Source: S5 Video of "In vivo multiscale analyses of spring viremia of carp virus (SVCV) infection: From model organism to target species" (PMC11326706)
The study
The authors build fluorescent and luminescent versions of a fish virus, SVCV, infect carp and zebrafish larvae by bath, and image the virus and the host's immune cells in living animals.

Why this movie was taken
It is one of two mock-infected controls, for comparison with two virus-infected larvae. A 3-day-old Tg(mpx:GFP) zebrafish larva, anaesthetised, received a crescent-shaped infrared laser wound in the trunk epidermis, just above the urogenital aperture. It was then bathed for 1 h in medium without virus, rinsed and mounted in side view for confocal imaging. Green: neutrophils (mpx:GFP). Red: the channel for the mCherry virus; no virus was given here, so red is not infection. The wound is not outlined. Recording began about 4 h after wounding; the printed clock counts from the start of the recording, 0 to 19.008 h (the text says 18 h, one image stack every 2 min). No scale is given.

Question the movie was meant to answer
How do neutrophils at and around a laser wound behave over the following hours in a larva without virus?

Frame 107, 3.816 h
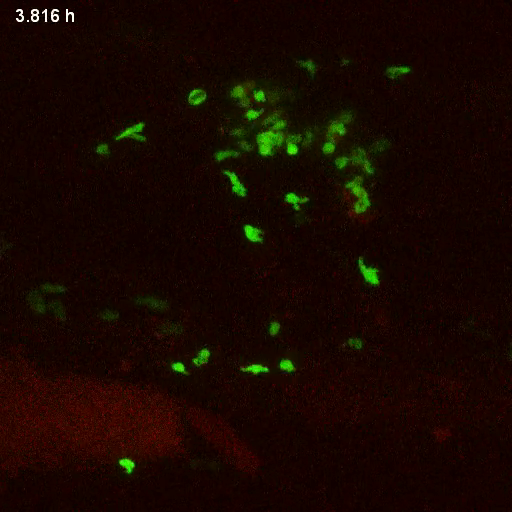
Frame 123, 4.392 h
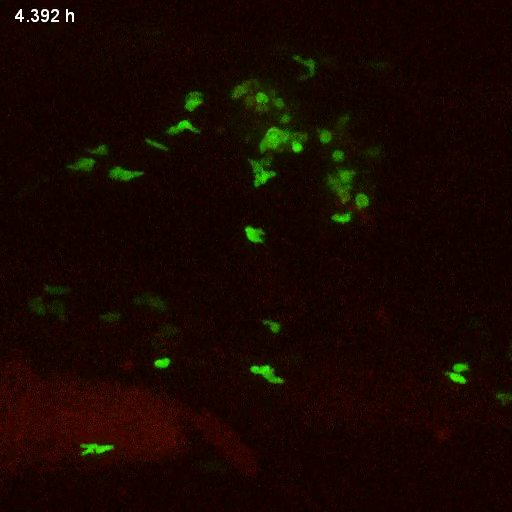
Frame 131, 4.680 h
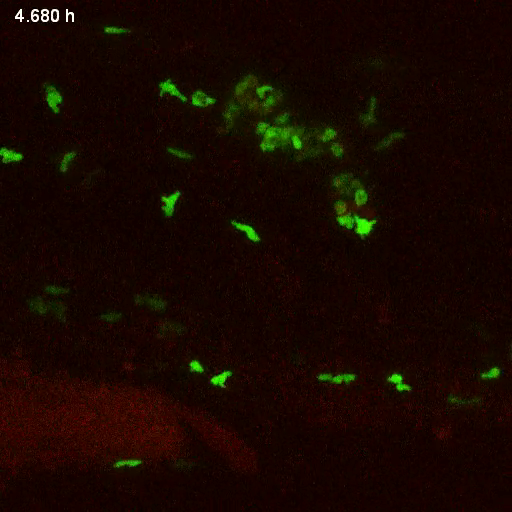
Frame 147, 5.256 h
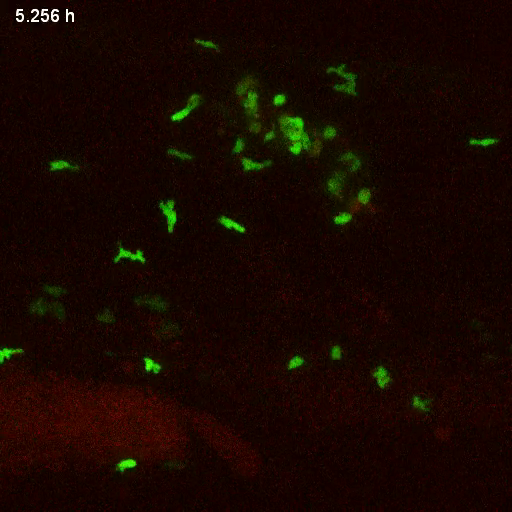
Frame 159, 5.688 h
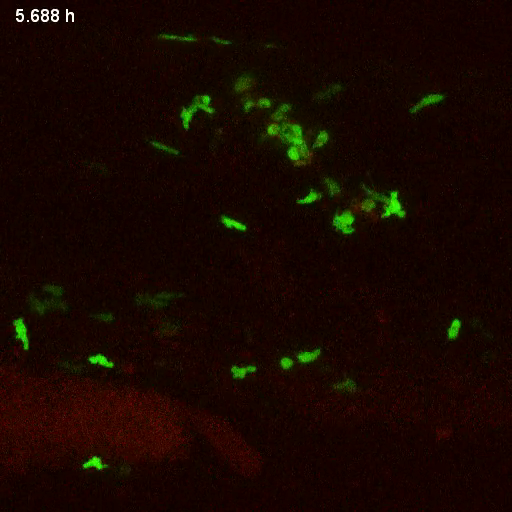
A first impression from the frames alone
Long-stationary neutrophils at separate sites become mobile within roughly the same half hour. Seen: the oval cell at the headward flank keeps its post until about 3.8 h and is irregular by 4.32-4.39 h. A small rounded cell well above the yolk extension stays at nearly one place from 0 to 4.32 h, is irregular at 4.39 h and absent from that post by 4.68 h. The lobed cell below the band keeps almost the same outline from 0 to 4.39 h and is a stretched rod at 4.68 h. Note 8 also records a resting cell nearer the yolk putting out a protrusion then. They are many cell diameters apart with no obvious shared contact. Inference: a tissue-wide change in cue, a blood-borne signal or a disturbance of the mount could release them together; chance is also possible with so few cells. The timing overlaps the crowd's shrinkage.

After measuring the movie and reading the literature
Five parked neutrophils stir within 48 minutes
In one uninfected wounded fish larva, five of the five isolated resting neutrophils in a hand-picked set changed shape or moved off within 48 minutes, but automated tests find this no more clustered than chance, three sister larvae do not show it, and an optical disturbance hit the recordings in the same half hour.

First, what went against the finding. A shape-aware detector, run with the same rules on all four larvae, counts 5 ends of arrest in frames 104-128 of this movie against about 3 expected (P 0.14-0.21), and no excess in the other mock or the two infected larvae. Two earlier position-based tests agree. Synchrony is therefore not established.

The individual events are real. Neutrophils near a wound sometimes park, rounded or with a fixed outline, for hours. The oval cell at the headward flank bulges at 3.96 h, the small round cell above the yolk extension protrudes at 4.39 h and leaves, and the lobed cell below the band unfolds at about 4.54 h. Two more parked cells stir at 3.74 and 4.07 h. So 5 of 5 hand-curated isolated cells in one larva change within 48 minutes. "Become mobile" fits three of them: the oval cell ruffles at its post until about 7.8 h, and the lobed cell shifts slightly and parks again.

In the hand-corrected list of ten arrests this clustering looks rare (P 0.001-0.005), but the list was completed after the pattern was known, and any three onsets as close as the reader's are expected in about 28% of trials.

A disturbance did occur. The picture dims and blurs at frames 116-118 and slightly at 128-130; two other larvae dip in the same half hour and all three again at frame 517, suggesting one session with an immersion or bubble problem (inference). It did not make the shape changes, which persist in sharp frames, and the yolk does not move. As a trigger it fits poorly: two of five onsets precede every dip, and the infected larvae with comparable or stronger dips show no release. Temperature and stage logs, which would settle it, are not published. The dips probably explain the spikes near 8.3 h in Fig 12B.

The simplest account is independent ends of arrest while this larva's neutrophils gradually grew more active, before crowd fluorescence fell fastest at about 6.4 h. That is inference; cause and independence are untested. The paper reports the population decline from 8 h after wounding, not single cells. The nearest opened work, PMC6856356, describes the switch from clustering to dispersal, and PMC3413999 describes random departure. What remains new is small: timed arrest ends of five cells in one animal. A blind census of arrest durations in several undisturbed larvae would decide whether a shared retention state lapses.

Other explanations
1. Shared disturbance of the mount (immersion water, temperature, stage). About 0.15. For: optical dips in the same half hour in 3 of 4 movies (main 116-118, 128-130; S6 114-115, 126-127, 130-131; S7 112-113, 122-125, 131-133) and at 517 in the same three, so probably one session (inference). A water layer or bubble under the 25x water-immersion lens fits (inference). Against: 2 of 5 onsets (105, 111) precede any recorded dip; yolk does not shift; S6 and S7 had more or deeper dips and no excess of releases; S7 has two round arrested cells that sit through them. Needed test, not possible: temperature, focus and stage logs are not published.
2. Tissue-wide or blood-borne cue, or lapse of a shared retention cue. About 0.08. For: wide separation, curated clustering. Against: all automated tests, mixed outcomes, no repeat in the other mock. Needed tests, not possible here: cue reporter, perturbation, more larvae.
3. Contact by passing cells as sole cause. About 0.05. For: near-yolk and faint cells had visitors. Against: the lobed cell was visited at about frames 53-75 without release, and no visitor is seen at the small cell in frames 115-123.
4. Focus artefact making false shape changes. About 0.02. For: dips overlap. Against: changes are seen in sharp frames and persist.

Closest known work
PMC6856356 (opened, passages read) is nearest: Cxcr1/Cxcr2 trafficking controls neutrophil clustering and dispersal at zebrafish wounds. Same: switch from congregating to exploratory movement at a wound. Differs: concerns the cluster, not isolated arrested cells outside it, and no synchronous onset in the passages read.
PMC3413999 (opened, passages read): neutrophils leave a zebrafish tail wound by random diffusion. Same: undirected departure, in line with my explanation. Differs: population positions, no arrest durations.
PMC6684839, PMC7604347, PMC7372224: abstracts only, not opened; retention by CXCL12/CXCR4, wound migration patterns, swarming.
PMC11326706 (source, opened): population decline only.
What is left as new: frame-timed ends of arrest of five single cells in one larva, without significant automated clustering. Five searches showed no paper titled or summarised as synchronous release of separated arrested neutrophils.

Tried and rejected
S4 release excess at one tracker setting: rejected, absent at five other settings and in the shape-aware test. Position-only trackers break chains (oval lost at 82, small cell split at 35/46) and miss shape change, so I ran a shape-aware detector; it also fragments and duplicates some cells, and uses a rule fixed before counting but a window (104-128) chosen from the main movie. Its largest scan peaks lie elsewhere: main near frame 476-483 (9 ends, during late drift), S6 at 468 (22 ends, P 0.008), probably drift and not pursued. Green-cell registration up to 3 px set aside because the yolk did not move. First activity run failed for memory, rerun in a check. Not run: blinded human census; logs unavailable.

